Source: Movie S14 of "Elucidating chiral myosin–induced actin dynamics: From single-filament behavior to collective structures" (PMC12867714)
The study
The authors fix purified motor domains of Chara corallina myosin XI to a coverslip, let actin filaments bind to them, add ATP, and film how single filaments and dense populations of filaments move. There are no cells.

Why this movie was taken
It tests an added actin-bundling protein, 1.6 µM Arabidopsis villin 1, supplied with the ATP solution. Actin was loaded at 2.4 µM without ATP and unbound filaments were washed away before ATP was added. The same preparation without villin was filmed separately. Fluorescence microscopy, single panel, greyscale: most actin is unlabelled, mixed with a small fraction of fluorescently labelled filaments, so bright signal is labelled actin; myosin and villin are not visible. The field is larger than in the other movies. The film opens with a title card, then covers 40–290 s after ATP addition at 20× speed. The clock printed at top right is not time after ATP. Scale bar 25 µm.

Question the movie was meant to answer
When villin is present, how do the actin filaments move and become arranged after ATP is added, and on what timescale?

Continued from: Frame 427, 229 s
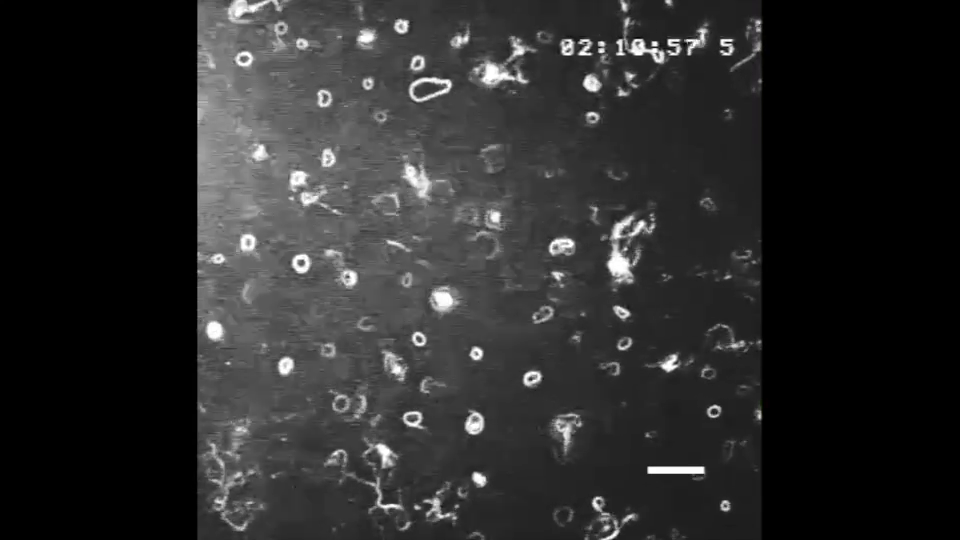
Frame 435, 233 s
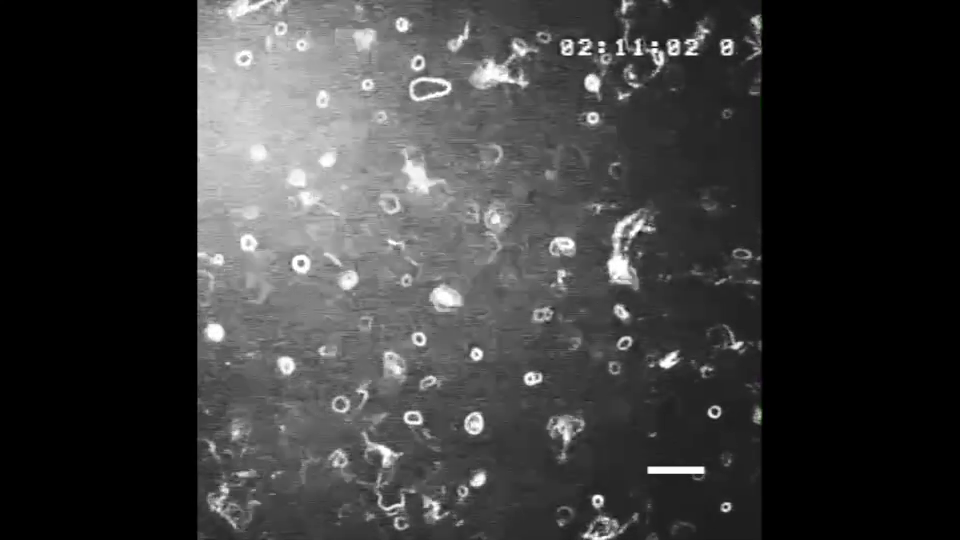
The bundles are still closing into rings, while established rings diverge further, over about 5 s to roughly 210 s after ATP. Near the field's centre, a hooked bundle with a tail curls into a small loop, and an angular, incomplete ring becomes rounder and closed. Another ring loses its tail, leaving only a faint strand nearby, so the tail may have been partly wound in or have broken off. Myosin probably keeps driving the bundle ends along curved paths, with villin binding overlaps.

A notched ring narrows to a small oval, and an elongated one pinches into two lobes, suggesting uneven tension around the loop. Several others fill into spots beneath a returning haze. Neighbouring rings under the same haze stay hollow, so some filling may be real collapse, but blur makes this uncertain.

The large lobed loop and many small rings barely change in outline, but the clear small rings keep turning clockwise, going through almost half a turn in this time. Branched clumps draw in or rearrange their arms without becoming clean rings.

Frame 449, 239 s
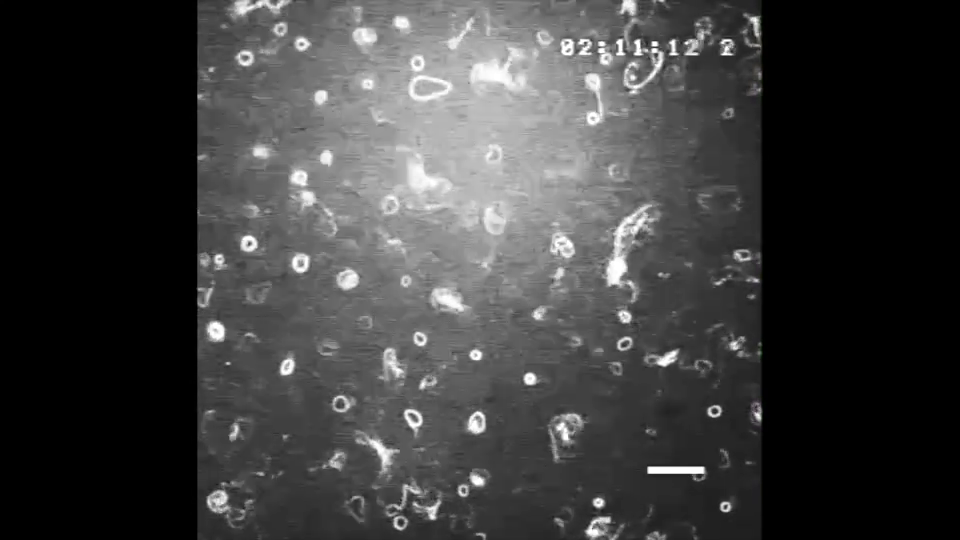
Ring winding and unwinding now run side by side, over about 10 s to roughly 219 s after ATP on the printed clock. One ring takes up its neighbouring strand within about 6 s and becomes a denser coil, and a tangle near the field's corner winds into a spiral ring. In contrast, a compact spot pays out a strand about 13 µm long, at about 1 µm per second, until it reaches a small ring. That is close to the rim speed of the turning rings, so probably a bundle end escaped its curved path and myosin drove it straight on; villin's hold on successive turns may therefore be reversible. The notched oval likewise becomes a teardrop with a short tail.

The pinched, two-lobed ring collapses to a spot, and another double loop tightens into one small ring, supporting uneven tension around loops. As the haze passes, at least two apparently filled spots prove hollow, so their filling was optical; others remain compact. The large loop and many small rings persist, and the small rings clear enough to follow keep circulating clockwise at about 1.4 µm per second.

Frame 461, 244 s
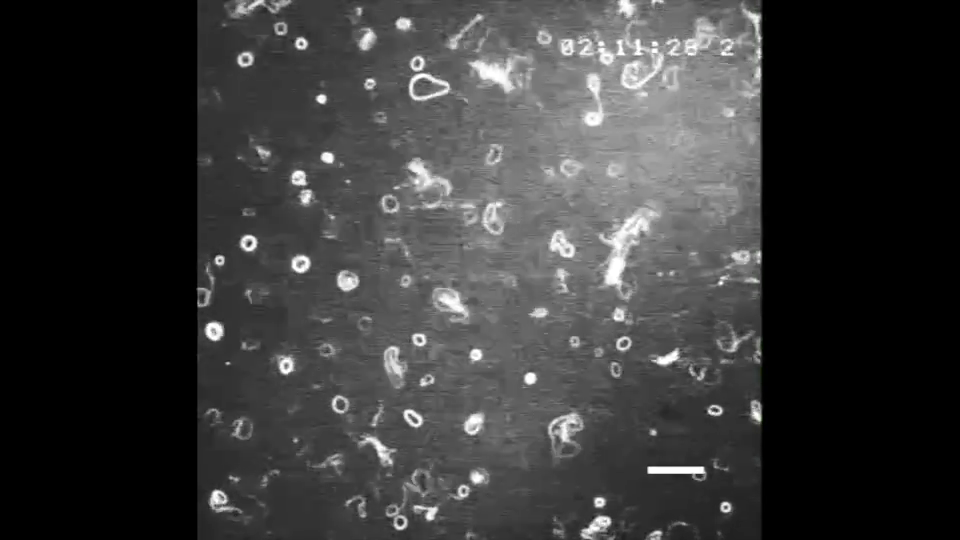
Actin is still passing between clumps, strands and rings, over about 8 s to roughly 227 s after ATP. The strand paid out earlier now bridges its source spot and the small ring. A second bundle, which had come down from a neighbouring cluster and swung clockwise towards the same ring, joins it from the far side and is drawn in within several seconds as the ring thickens and the source looks slimmer. The ring's clockwise circulation probably reels in both strands, and villin retains them, so one coil may grow at another's expense.

Branched clumps also produce loops at their edges. A clump near the field's centre shows a distinct loop beside it, the straight arm of another bends into one, and the large bright clump extends a side arm. Mixed polarity in a clump therefore does not prevent curling at its margins, where arms may be locally of one polarity.

The teardrop ring loses its tail and becomes a clean oval, whereas the corner spiral opens into a clump with an arm. The large loop and many small rings persist, the clear small ones still turning clockwise.

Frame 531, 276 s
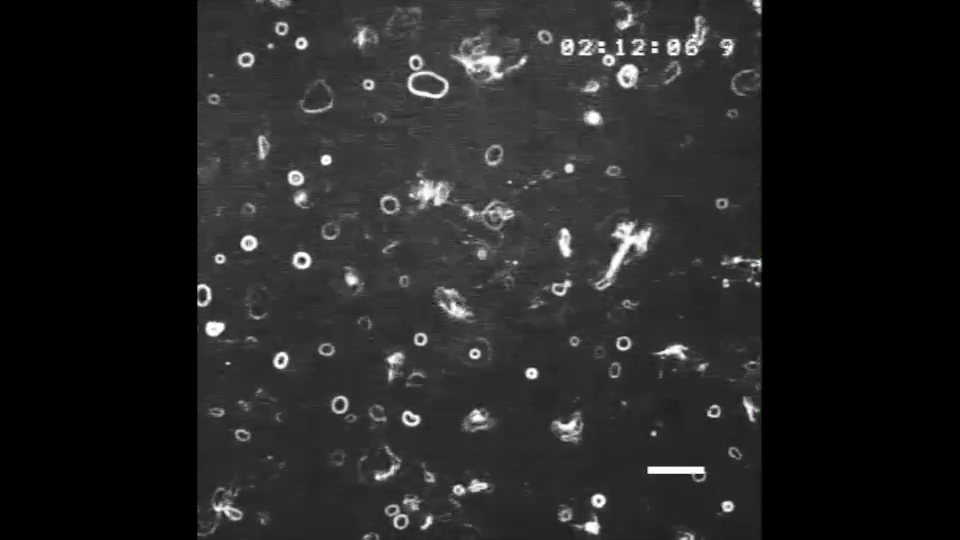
Ring assembly is levelling off but has not stopped. Over about 46 s, to roughly 274 s after ATP on the printed clock, the number of cleanly closed rings rises by about a third until about 250 s and then holds, while looser bundles are still recruited. The hooked ring winds its long tail into a compact coil, and a faint arc near the large bright clump condenses into a clean ring about 5 µm across. Near the opposite corner, the arm of a branched clump and a strand from a neighbouring tangle line up end to end over almost 40 µm, then part again; the strand curls into a small loop, and the clump folds into a wide incomplete ring.

The small rings keep their place and size because their actin circulates on the spot: all that can be followed turn clockwise, at about 1.3 µm per second. The large loop rounds without contracting, and its bright patches also run clockwise.

The bridging strand disappears within about 8 s and its recipient ring fills, supporting transfer, although the source survives. Another ring contracts to a spot and the double loop collapses. The haze has cleared, so these look like real collapses. The bright clump throws out side loops and draws them back, probably because opposed polarities stop them separating.

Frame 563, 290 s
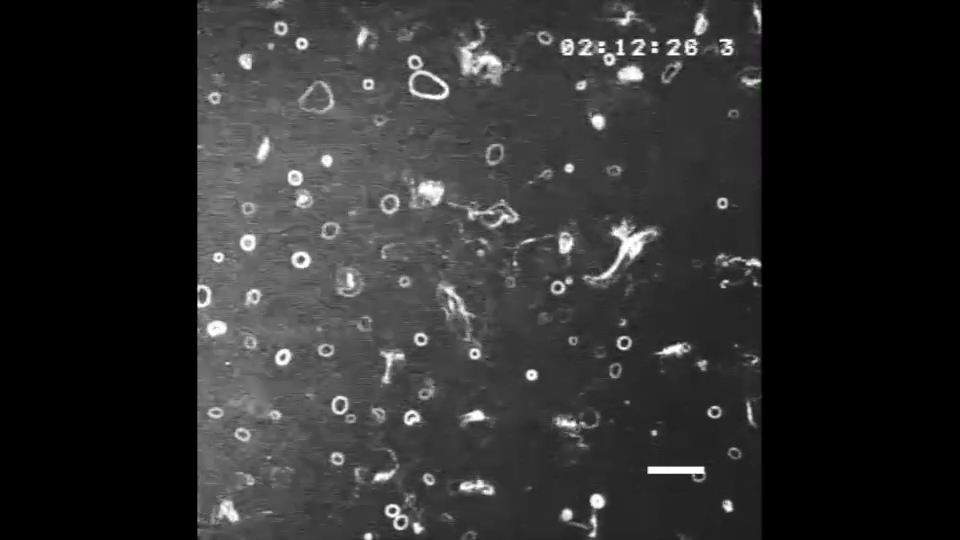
Clockwise circulation now persists in the ring population while filaments still exchange between clumps and rings, about 295 s after ATP on the printed clock. Many small rings stay in place over these 21 s, long enough for roughly two full turns, and every ring clear enough to follow turns clockwise with its rim at about 1.3 µm per second. The system has reached a moving steady state locally; it has not stopped. A faint loop 10–14 µm across near the field's edge opens into an arc, then winds into a brighter ring about 6 µm wide. A clump extends an arm that curls within a few seconds into a side ring, and another becomes encircled by a faint loop. Probably myosin drives locally same-polarity filaments out of these clumps, and villin joins them where they overlap.

Late collapse also continues: one round ring crumples within the final few seconds, and two on the haze-free side fill in. The large lobed loop persists.

With villin, then, a coherent stream of gliding filaments turns clockwise and clusters within about a minute of filming, forms rings mainly after about 130 s, and keeps them turning for minutes. This study's villin-free rings appear only about 10 min after ATP and are several times wider, which suggests that villin speeds and tightens ring formation, although conditions other than villin may differ.

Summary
Surface-bound Chara myosin XI motor domains drive actin across the glass, while villin 1 is known to crosslink filaments that meet. Times here are after ATP, taken from the printed clock with the first actin image as 40 s. At 40 s the labelled actin was scattered as short filaments along one axis, nearly all gliding the same way at about 2.5 µm per second. Over the next 70 s the stream's heading swung steadily clockwise, lost its order and slowed to about 1.5 µm per second. Knots were distinct by about 60 s, and by about 87 s strings and clumps had grown as the spaces between them emptied. By 110–120 s, bundles tens of micrometres long slid, kinked and reconnected, and early loops failed. Mainly after 130 s, bundle tips hooked clockwise, met their own tails and wound into rings, about twenty by 157 s. Rings dominated by about 204 s and levelled off after about 250 s. Until filming ended at about 295 s, many small rings held their place with filaments circulating clockwise inside them, at about 1.3–1.4 µm per second, while others tightened, opened or collapsed. Probably, the motors curve each filament to one side, same-polarity bundles curl together and villin holds their overlaps, whereas opposed polarities keep clumps tangled.

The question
The movie answers most of it. Dispersed, aligned, co-moving actin (119 s label, 40 s after ATP) becomes bundles and clumps (171 s label, about 118 s), then mostly rings (233 s label, about 210 s), which persist alongside clumps and remodelling bundles to the end (290 s label, about 295 s). Movement is resolved too: polar streaming that bends clockwise, then rings that almost all turn clockwise, about once in 10–15 s for the small ones. The first 40 s are missing. Villin's own effect needs comparison: in this study's villin-free films, rings appear about 10 min after ATP and are about 17 µm across, with broad, loose rims, against about 5 µm here. That suggests villin speeds and tightens ring formation; it is not needed for rings or for their handedness.

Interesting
1. One handedness runs through every scale: the stream turns clockwise, hooks close clockwise and essentially every measurable ring circulates clockwise. This is probably a motor bias passed on to bundles, because villin-free filaments and rings turn the same way. Confidence is high for the direction, moderate for the cause. Test: repeat with a motor that glides actin straight, with and without villin.

2. Most persistent rings settle near 5 µm, while a large lobed loop persists for over 80 s with its patches also circulating clockwise, so small size is not needed for stability. Some rings contract to spots; these may contain mixed polarity, or ends that slide past each other and add turns. Confidence is high for size, low for cause. Test: vary villin and filament length, and label filament ends.

3. Gliding slows from about 2.5 µm per second in the stream to 1.3–1.4 µm per second in rings, against about 3.5 µm per second for sparse villin-free filaments. Crosslinks may add drag, though crowding or ageing motors could do the same. Strands paid out by coils move at a similar pace and can be reeled into neighbouring rings, so rings may compete for actin. Confidence is high for the speeds, low for villin as the cause and for net transfer. Test: measure rim speed across villin concentrations, and photoactivate actin in one ring.

